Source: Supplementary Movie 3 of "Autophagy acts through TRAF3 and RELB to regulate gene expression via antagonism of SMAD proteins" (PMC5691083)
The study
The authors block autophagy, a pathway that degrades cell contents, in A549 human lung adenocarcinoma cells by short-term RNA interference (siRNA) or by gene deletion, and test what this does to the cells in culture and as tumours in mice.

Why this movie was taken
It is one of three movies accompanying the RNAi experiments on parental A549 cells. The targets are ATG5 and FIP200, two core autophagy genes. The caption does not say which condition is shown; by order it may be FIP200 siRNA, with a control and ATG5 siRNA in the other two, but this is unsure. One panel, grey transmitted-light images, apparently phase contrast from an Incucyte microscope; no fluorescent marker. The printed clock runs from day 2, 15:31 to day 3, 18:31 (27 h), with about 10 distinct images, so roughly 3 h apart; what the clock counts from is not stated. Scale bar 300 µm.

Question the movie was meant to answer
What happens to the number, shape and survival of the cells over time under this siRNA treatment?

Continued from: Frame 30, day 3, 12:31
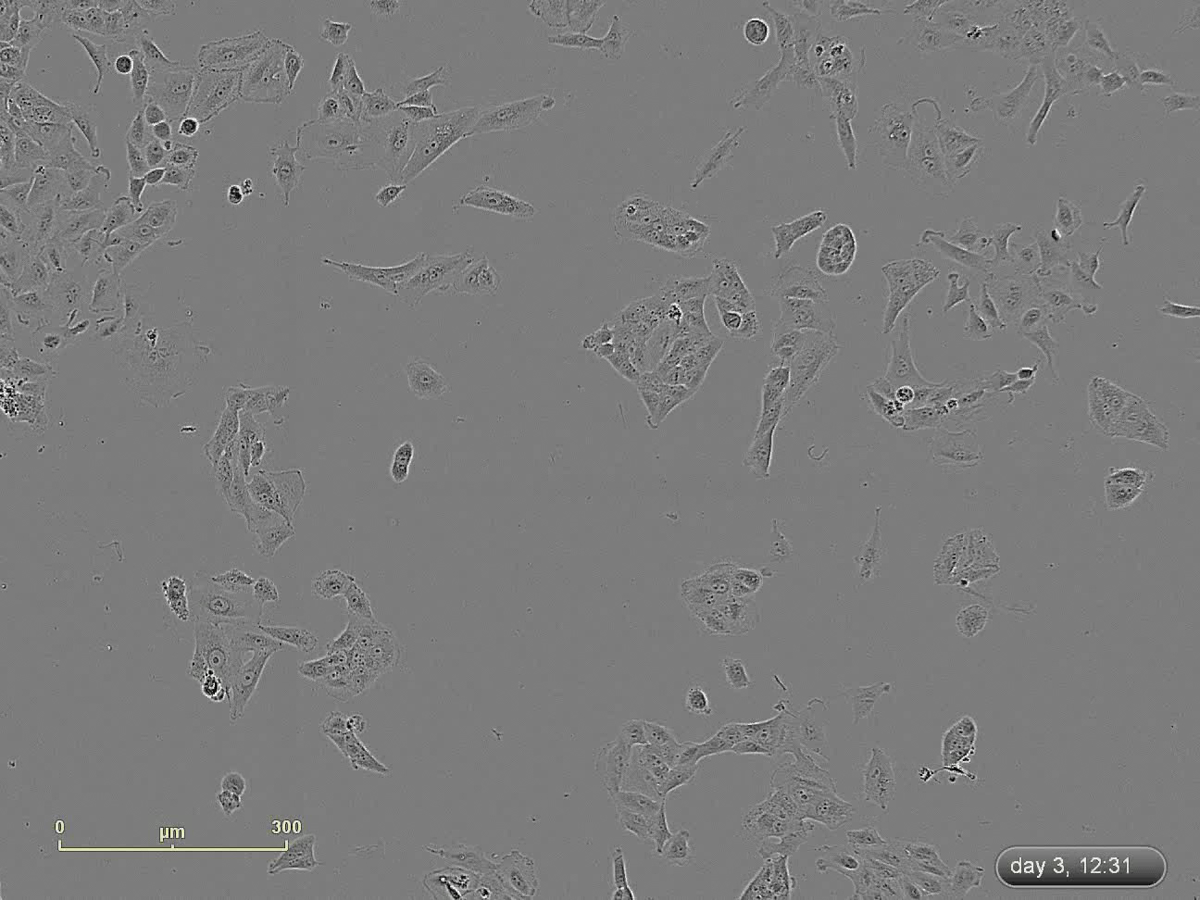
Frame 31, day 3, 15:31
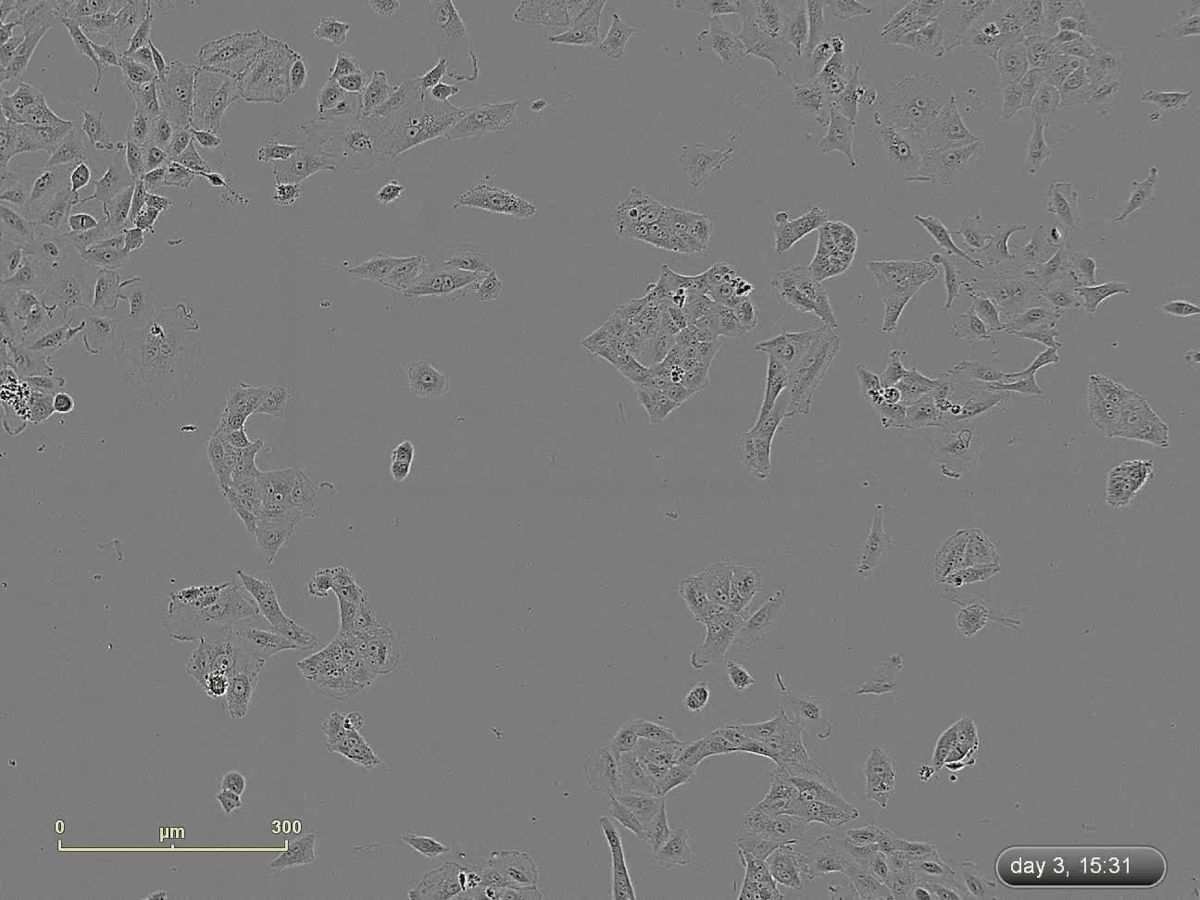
The A549 cells are still entering and leaving mitosis. In the left-hand epithelium a lens-shaped cell now holds a sharp dark bar, probably a metaphase plate, and a new sphere has rounded up near the left edge, against the persistent beaded mass. The spheres beside the upper-left knot and at the top-centre cluster have given way to flat cells, as expected if they divided.

The knot itself has relaxed into spread or elongated cells, so its contraction was temporary, though one cell there is thin and trails beads, probably retraction remnants. The island below has regained a continuous sheet with smooth, inward-curving free edges, like the arched bridge at lower centre. Such edges suggest tension, probably from actomyosin bundles. The compact dome colony beside the central island, isolated until now, has touched a neighbour above and the strip below, and its facing margin curves in between them.

The dense beaded sphere is gone from its place. It probably detached, but a blebbing body now nearby could be it, or a retracted neighbour. New beads crowd one corner of the central island, so scattered loss may continue, without collapse.

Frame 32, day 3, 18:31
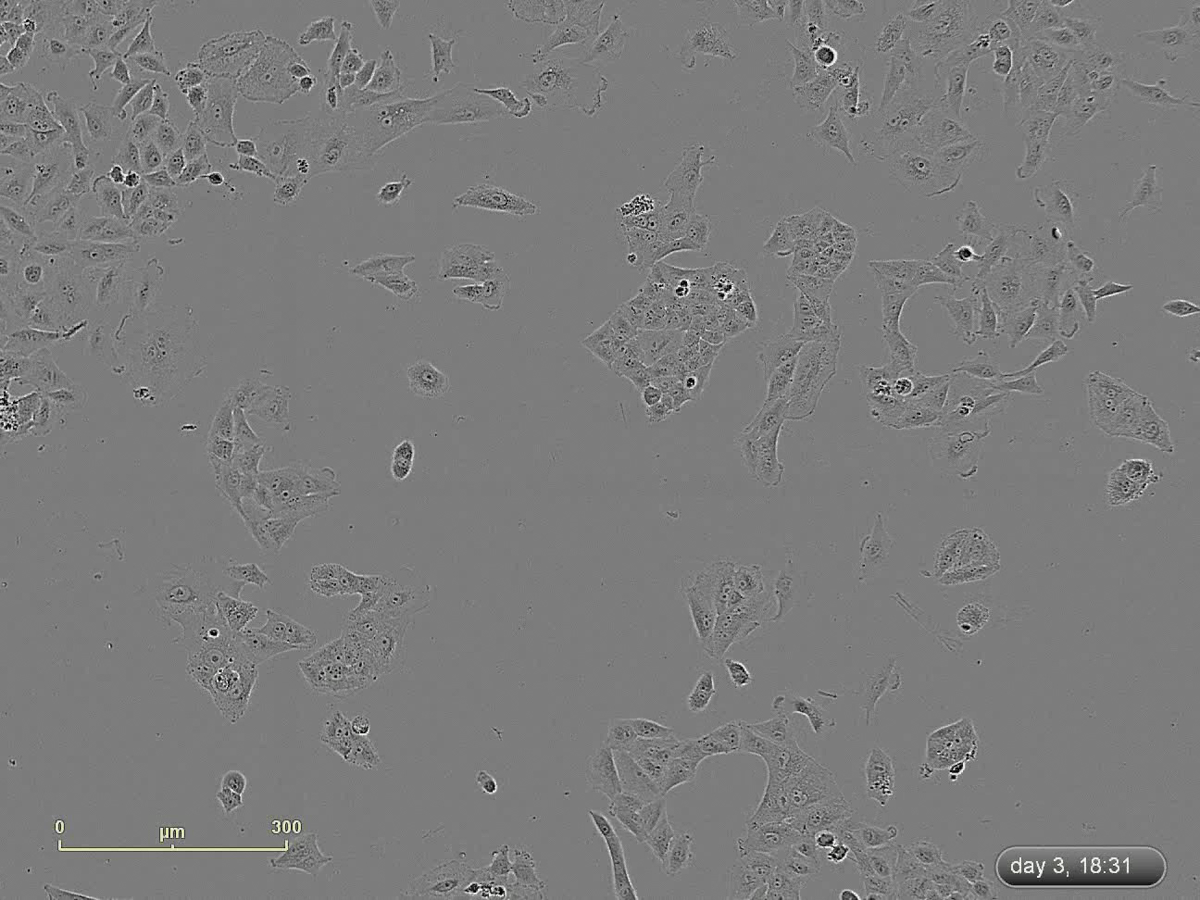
The A549 cells are still dividing, attaching and moving at the end of the movie. In the left-hand epithelium, the cell with the metaphase plate and the sphere near the left edge have both given way to flat cells, as expected after completed divisions. Two small, rough, rounded bodies now sit together higher in that sheet, perhaps new daughters, though blebbing cells could look similar.

The dome colony, compact and bright-edged since day 2, has flattened into a sheet continuous with the strip it touched three hours ago, so contact with spread neighbours probably let its cells spread. Cells to its right form a curved bridge. The blebbing body near the upper-left knot's edge has given way to a flat cell, so it was probably a retracted neighbour that re-spread. The beads at the central island's corner have condensed to a few bright bodies in a continuous sheet, as the earlier granule heap did, which fits clearance of a dying cell but does not exclude recovery. The small island above now has a beaded heap at one edge, possibly a new death.

The compact two-lobed body still has not spread or separated. Over 27 hours the area covered by cells has roughly doubled, so growth and spreading outweigh scattered loss, but without the matching control I cannot tell whether siRNA slowed growth, and autophagy loss is not visible.

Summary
A549 lung cancer cells adhere, spread, round up to divide, and re-attach as epithelial islands. Autophagy would normally recycle their proteins and organelles; this movie follows the cells after siRNA probably aimed at that pathway, without showing autophagy itself.

On day 2, 15:31, cells were sparse singles and small islands, several in apparent metaphase. By 18:31 those mitoses had ended, two leaving flat cells and one a lobed body that stayed compact to the end. A single cell that rounded by 21:31 was a flat pair by day 3, 0:32. Rounding and re-spreading continued throughout. Many knobbly, blebbing cells flattened again, so blebbing often reflected weak adhesion and contraction.

From day 3, 3:31, migration joined, loosened and rejoined islands. At 6:31 a granular heap, probably an apoptotic cell, appeared in the central island, and by 9:31 it had shrunk within a continuous sheet; a larger beaded mass at the left edge, in view from 0:32, was never cleared. By 18:31 the left and upper-right groups were much denser, and a dome-shaped colony had flattened after meeting its neighbours.

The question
The movie answers partly. Cell-covered area rises from about 17% to 37% of the field in 27 h. It doubles equally away from the field edges, so entry across them is not the main cause, but spreading adds to area and I did not count cells. Shape stays mainly flat and epithelial, with reversible rounding, blebbing and elongation. Most cells survive; the strongest candidate deaths are the heap and the fragmented lower-right sphere at 6:31, and no collapse follows. The treatment shown therefore does not stop division or kill the population within 27 h. Covered area also roughly doubles over the same clock hours in Supplementary Movie 2, but which condition each movie shows is not stated. The authors' supplementary text discusses a growth defect for these experiments; without the identified control and proof of knockdown, this movie alone neither shows nor excludes one.

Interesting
First, cycling is uneven. The isolated spindle above the elongated strip stays one cell for all 90 h on the file's clock, which starts at day 0, and a small round single below the strip stays one cell from at least day 2, 3:31, while islands fill. This could mean quiescence, contact-dependent growth or uneven transfection. I am confident of the persistence, unsure of the cause; a FUCCI cell-cycle reporter with single-cell LC3 or p62 staining would test it.

Second, one cell beside the left epithelium flattens enormously by day 3, 6:31 and stays so at 18:31 without visible division, with two nuclei apparent by 15:31. A bead-topped round body met it on day 2, 15:31, so it may be binucleate, senescent, fused or two overlapping cells. I am moderately sure of the behaviour, and the cause is a guess. Membrane and DNA labels, p21 and senescence-associated β-galactosidase would help.

Third, blebbing often reverses: that same small round single is knobbly at day 2, 15:31 and flat by 21:31. It could be slow re-attachment or a survivable stress. I am fairly sure of reversal; caspase-3/7 and annexin V imaging at shorter intervals, with and without ROCK inhibition, would separate it from apoptosis.

Fourth, spreading after mitosis is uneven: of three apparent metaphases at day 2, 15:31, two gave flat cells within 3 h, while the third became a compact two-lobed body that had not spread 27 h later. In MCF10A cells, losing ATG5 or FIP200 increased spreading on fibronectin and slowed directional movement (PMC7417463), so poor spreading is not the simple expectation. Uneven adhesion or failed separation are guesses; nuclear, membrane and paxillin markers would test them.

